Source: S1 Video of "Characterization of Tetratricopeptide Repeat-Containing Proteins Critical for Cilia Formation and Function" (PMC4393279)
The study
The authors look for TTC genes whose expression changes as cultured mouse tracheal cells become multiciliated, then knock down candidates in zebrafish embryos with antisense morpholinos and examine the embryos and their cilia.

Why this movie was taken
It is the control for the high-speed films of cilia in the pronephric (embryonic kidney) duct. The frame is labelled "control"; the text indicates an embryo injected with a standard control morpholino. It was 60 h post fertilization, treated with PTU to block pigment and with BDM, and embedded in agarose. Single greyscale panel, apparently transmitted light, no fluorescent marker; inverted microscope, 63x oil objective. Anterior is to the left. The vertical red line is drawn on the image and marks where a kymograph was taken. Captured at 200 frames per second (5 ms per frame), replayed at 30; the printed clock runs from 0 to 1050 ms. Scale bar 5 µm.

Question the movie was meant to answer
What movement, if any, do cilia in the pronephric duct of a control embryo show, with what pattern and at what frequency?

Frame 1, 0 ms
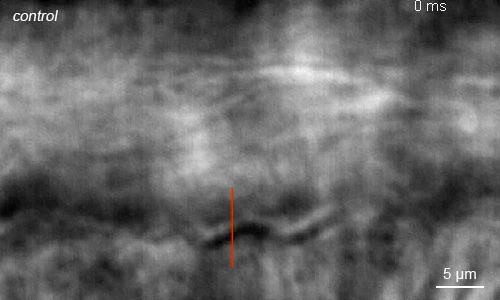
The pronephric duct drains the embryonic zebrafish kidney: a single-layered epithelial tube whose cells extend cilia into a narrow lumen. Other work shows that some of these cells carry one cilium and others a tuft of motile cilia [PMC1781496, PMC9844391]. In each motile cilium, dynein arms slide neighbouring microtubule doublets, and the axoneme converts that sliding into bends that travel from base to tip, helping drive fluid toward the cloaca. When this fails, fluid backs up and cysts often form. This control embryo sets the normal pattern and frequency against which TTC knockdowns can be judged. BDM inhibits muscle myosin, so it should quiet heartbeat and twitching while leaving ciliary dynein largely able to work.

Here a cilium, or a tuft bundled tightly enough to look like one, lies lengthwise in the duct, visible for roughly 14 µm by its refraction. It holds a smooth S-shape, with a crest just posterior to the kymograph line between two troughs, so that one full wave spans about 8-9 µm. Such alternating bends are what an actively beating axoneme would show caught mid-wave, but a still, curved cilium could look similar. One frame cannot establish motion, wave direction or which end is the base; the crest's displacement over the next few milliseconds should.

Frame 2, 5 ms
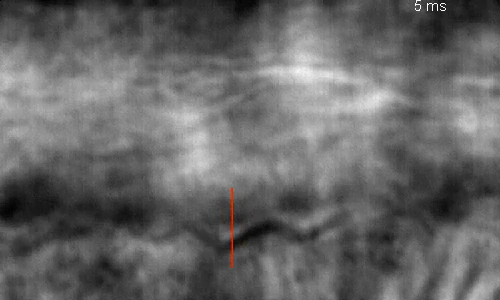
The cilium is beating: over 5 ms its whole train of bends travels posteriorly. The crest just behind the kymograph line and the troughs on either side all advance, the troughs by about 1.7 µm, while the surrounding tissue stays put, so this is neither a still, curved cilium nor embryo drift. The shaft slides sideways at the line as the anterior trough approaches, and a further arm becomes visible anterior to that trough. This fits dynein activity switching between sides of the axoneme and propagating bends from an anterior base toward a posterior tip, though the base itself is not visible. Such a wave would probably push fluid toward the cloaca, the direction of cilia-driven flow reported for this duct by about 50 h [PMC9844391].

At roughly 350 µm/s and 8-9 µm per wave, this suggests about 40 Hz, a provisional figure from one interval that needs a complete cycle to confirm.

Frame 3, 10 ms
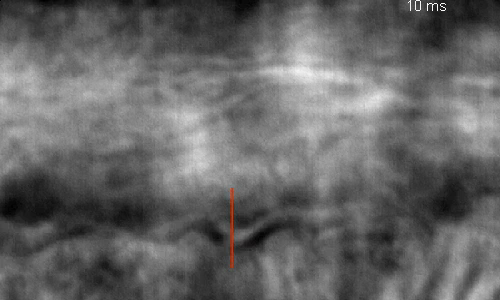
The cilium keeps propagating its wave toward the cloaca: the trough that was just anterior to the kymograph line has crossed it, moving about 1.5 µm, while the following crest has moved posteriorly by about 2.5 µm. The two intervals together suggest bend speeds of roughly 300-400 µm/s, perhaps faster farther along the shaft. A new crest now stands out anterior to the line, as expected if dyneins keep starting alternating bends nearer a probable anterior base. Crests lie nearer 10 µm apart, so roughly 40 Hz still fits, but no full cycle has been seen.

At the line, the shaft moves little because the trough is passing, the turning point of its side-to-side swing. The posterior trough and arm are no longer traceable; that segment probably left the focal plane, or the wave ran off the tip. A short strand paralleling the rising arm could be a second cilium of a tuft or an optical fringe, so cilium number remains open.

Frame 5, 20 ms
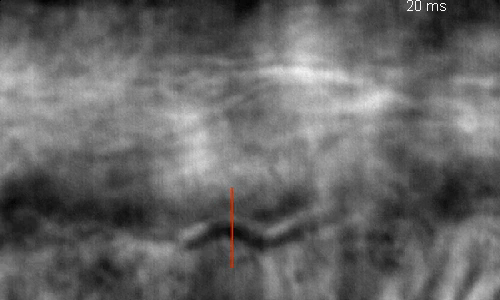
The cilium has completed about three quarters of a beat: its bends keep running posteriorly, and the shaft at the kymograph line has swung from just past a trough to about the top of the following crest. That half-cycle took roughly 12-13 ms, so about 40 Hz now has support from timing as well as bend speed. One more frame or two should close the cycle.

The crest and trough near the line each advanced about 3 µm in 10 ms, close to 300 µm/s, slower than the bends farther posterior had moved. Bends therefore probably speed up as they run along the shaft. Anterior to the crest, a further arm has sharpened as the next trough forms, as expected if dyneins on the opposite side of the axoneme start the next bend.

The strand beside the posterior rising arm moves with it, so it belongs to the beating structure, as a synchronous neighbouring cilium or a refraction fringe. Farther anterior, a fainter wavy line in the same lumen also carries a bend posteriorly through this interval and then loses contrast, so it is probably a second beating cilium.

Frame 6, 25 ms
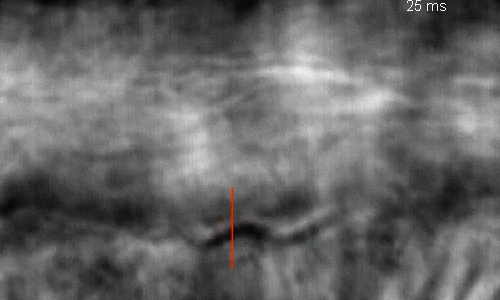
The cilium has now about completed one beat. Its bends ran posteriorly again, by roughly 2 µm in 5 ms, and the crest that was near the kymograph line now lies just behind it, close to its position at 0 ms, with the shaft at the line on the rising arm. One cycle in about 25 ms supports roughly 40 Hz, though 5 ms sampling leaves room for about 35-50 Hz. Each step is about a fifth of a wavelength, so a frame-rate illusion of direction is unlikely: an anterior-going wave would have to beat near 160 Hz.

The bends have quickened: the trough followed since 0 ms covered about 1.5 µm per frame near the line but 2.2 µm in the latest step, and the crest behind it also sped up. Together with the wider spacing of posterior bends, this suggests waves that lengthen and accelerate toward the probable tip.

A trough has formed anterior to the line as the next bend follows, consistent with dynein activity again switching sides of the axoneme. The shaft fades between the crest and the posterior trough, perhaps because it bends out of focus, so the beat may not be strictly planar.

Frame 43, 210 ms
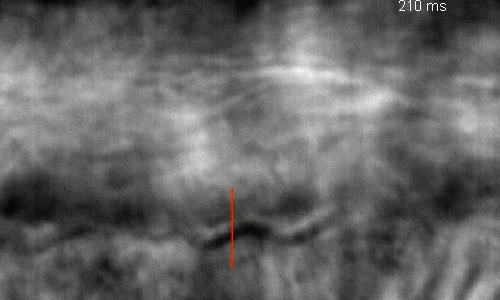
The cilium is keeping a stable rhythm. After 185 ms the shaft again forms almost the same S-bend, with its crest just behind the kymograph line and similar spacing and depth of bends, and the latest beat still carries every bend posteriorly. The dyneins have therefore kept a repeatable wave going without visible fatigue or reversal, and BDM has not visibly stopped it. Surrounding tissue has not shifted, so the return belongs to the cilium.

Seven beats fill this interval, giving about 38 Hz, and 25 ms falls slightly short of a full cycle.

Farther anterior, the faint wavy strand is clearer than at 25 ms, although the main cilium is at nearly the same phase. It has been beating throughout, sending its own bends posteriorly, and its contrast rises and falls with each stroke. It completed only about six and a half beats while its neighbour made seven, close to 35 Hz. It is therefore a second cilium, or tuft, in the same lumen, running slightly slower and not locked to the first.

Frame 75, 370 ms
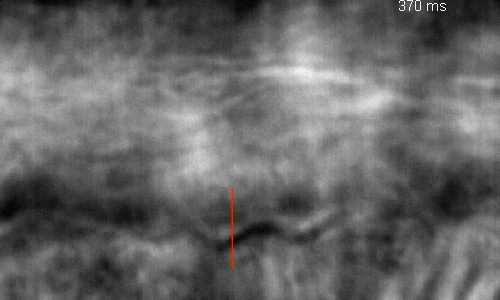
The cilium is still in the same steady beat regime, with no sign of slowing, stalling or reversal. At 370 ms a trough lies just anterior to the kymograph line and the next crest behind it. That is about 3 ms later in the stroke than at 210 ms, but bend depth and spacing are essentially unchanged and the duct wall has not moved. Dynein switching therefore still sends bends posteriorly in a regular train. Slightly more than six beats fill this interval, again about 38 Hz, and 25 ms still falls slightly short of a full cycle.

The descending arm is sharp near the line but fades each time it moves farther posterior. This repeatability favours a modest out-of-plane bend or a tilted shaft over random drift.

The anterior cilium has slipped another half cycle, making about 5.6 beats to its neighbour's 6.1, and is now at a low-contrast point of its stroke. Its slower rate has thus persisted, so each cilium keeps its own rhythm although both sit in the same lumen.

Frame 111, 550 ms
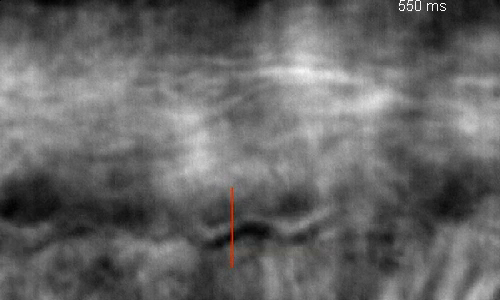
The cilium is holding the same rhythm past half a second: the bend train at 550 ms matches that at 370 ms, only slightly earlier in the stroke, with a trough just anterior to the kymograph line, a crest just behind it, and similar bend depth and spacing. The latest beat again carried each bend posteriorly, without a pause or reversal, so dynein activity still appears to alternate sides regularly. Nearly seven beats fit this interval, again giving about 38 Hz, and the last 25 ms once more fell slightly short of a cycle.

Farther anterior, the second cilium again forms a clear wave. It had a similar shape about one beat earlier and was less distinct in between, as its contrast follows its stroke. It made about 6.3 beats while its neighbour made 6.9. Since 210 ms the main cilium has gained one whole beat, thirteen against twelve, so the pair has returned to the same relative phase. That steady slip is what two independent oscillators at about 38 and 35 Hz would produce.

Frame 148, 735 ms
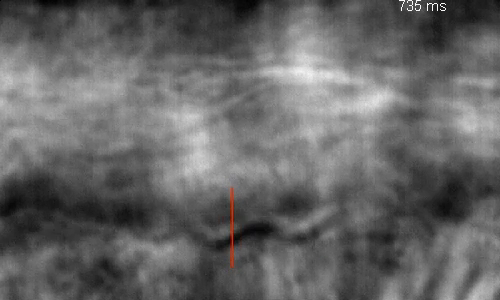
The cilium is still beating in the same regime after another 185 ms, so its dyneins continue to drive a regular, posterior-going wave with no visible fatigue. At 735 ms the bend train is only slightly further through the stroke than at 550 ms, by about 2 ms. Bend depth and spacing are essentially unchanged, and the duct wall has not moved. Seven beats fit this interval, giving about 38 Hz again. The latest beat carries each bend posteriorly, and 25 ms falls just short of a cycle.

The anterior cilium is at a low-contrast point now, although it formed a clear wave at nearly this phase of the main cilium at 550 ms. It last showed a similar wave about 15 ms ago, when the main cilium was at a different phase. It made about 6.5 beats in this interval, so the half-cycle slip is a real difference in rate. The two may sit on different cells; whatever coupling passes through the fluid is too weak to lock them.

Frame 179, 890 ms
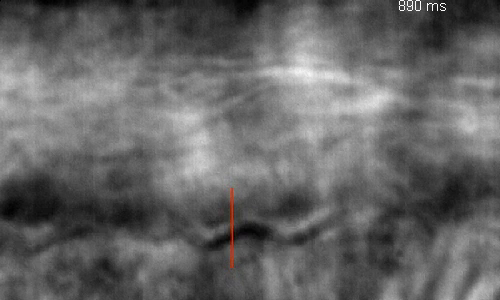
The cilium is still sending its bends posteriorly at the same rate, so dynein switching along the axoneme shows no drift, fatigue or reversal approaching 0.9 s. At 890 ms the bend train sits about 2 ms earlier in the stroke than at 735 ms, with its crest closer behind the kymograph line, while bend depth, spacing and duct wall are unchanged. Nearly six beats fit this interval, and the latest 25 ms again falls slightly short of a cycle. Counting from 210 ms, about 26 beats in 680 ms gives 38 Hz, a tighter estimate than any single interval.

The anterior cilium again forms a clear wave, though it was at low contrast at nearly this phase of the main cilium at 735 ms. It made about 5.5 beats to its neighbour's 5.9, so the two second-long rhythms are still slipping past each other at a similar pace. The strand paralleling the main shaft's rising arm, by contrast, still travels exactly with it, leaving a synchronous neighbour or a refraction fringe equally possible.

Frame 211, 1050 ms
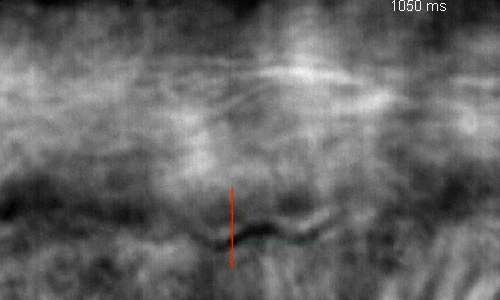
The cilium ends the recording as it began, with dyneins sending alternating bends posteriorly in a regular train. At 1050 ms it is about 3 ms later in the stroke than at 890 ms: the trough has come closer to the kymograph line and the crest lies farther behind it, with bend depth and spacing little changed. Just over six beats fill this interval, again near 38 Hz, and the last 25 ms falls slightly short of a full cycle.

The anterior cilium is at low contrast at nearly the main-cilium phase where it formed a clear wave at 890 ms, since it has again lost about half a beat on its neighbour. Fainter still, posterior to the main cilium, a third set of bends also runs posteriorly at about 37 Hz, probably another cilium out of focus.

This control thus shows sustained, base-to-tip-like waves over some 40 beats of the main cilium, each swinging the shaft about 2 µm. Its neighbours along the lumen beat in the same direction but each at its own rate. BDM has not stopped them; fluid flow is inferred, not seen.

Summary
The pronephric duct carries filtrate from the larval kidney toward the cloaca, probably helped by motile cilia in its lumen. In motile cilia generally, dyneins slide microtubule doublets and the axoneme turns that sliding into travelling bends. Here one cilium, or a tightly bundled tuft, is followed clearly along the duct. From 0 to 25 ms its alternating bends, about 8-10 µm per wave, moved posteriorly by roughly 1.5-2 µm per 5 ms, completing about one beat. They ran at about 300 µm/s near the red line and about 400 µm/s farther posterior, so the wave lengthens and speeds up along the shaft. Closely similar S-shapes returned at 210 ms and, slightly later in the stroke, at 735 and 1050 ms. The kymograph joins these times into about 40 uninterrupted beats of nearly constant height and spacing, each swinging the shaft about 2 µm. Dynein switching was therefore stable for a second under BDM, while the duct tissue stayed still. A fainter cilium anterior to it also sent bends posteriorly throughout, at about 35 Hz, and a still fainter one lay posterior to it, at about 37 Hz. The bases were not visible, so base-to-tip travel is inferred from wave direction; fluid flow was not visible either.

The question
The control cilium beats continuously with a regular, wave-like pattern whose bends travel posteriorly, at 38 Hz. Frames from 0 to 25 ms show the direction, and the recurrences at 210, 735 and 1050 ms, joined by the kymograph, show the stability. The two fainter neighbours share the direction but not the rate, so cilia in this duct ran at about 35-38 Hz without locking together. At 200 frames per second there are only about five samples per beat, enough for frequency but coarse for stroke shape. The movie answers clearly for this stretch of duct, but only partly for control ducts generally: it shows one embryo, one location and about one second, so variation between embryos is unmeasured.

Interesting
1. *Independent neighbours.* The anterior cilium lost about three beats on the main one over the second, slipping fairly steadily rather than locking. Cilia in one lumen can therefore share a wave direction, perhaps through a common cell polarity, while keeping their own clocks; fluid coupling was too weak to synchronise them here. Confidence is high for the anterior cilium's separate rate, moderate that the faint posterior motion is a third cilium, and low for the polarity explanation. Labelling cell borders and basal bodies would show whether each belongs to a different cell.

2. *Coupled strand.* A bright strand and a dark band beside the main shaft undulate exactly with it at a nearly constant distance of about 2.4 µm, at the same 38 Hz. These could be cilia of one tuft beating together, as multiciliated cells here carry about 15 cilia [PMC9844391], or refraction fringes of a single structure. Confidence is low. Sparse membrane labelling with high-speed fluorescence, or focal series, would separate them.

3. *Nonplanar beat.* The posterior shaft fades repeatedly at similar phases, suggesting a modest out-of-plane bend, or a tilted cilium passing through a shallow focal plane. A corkscrew beat has been reported for multiciliated cells of this organ [PMC9844391], which fits, but a single focal plane cannot show it. Confidence is low to moderate. Fast multiplane imaging could reconstruct the stroke, and tracer beads could test whether its shape affects flow.

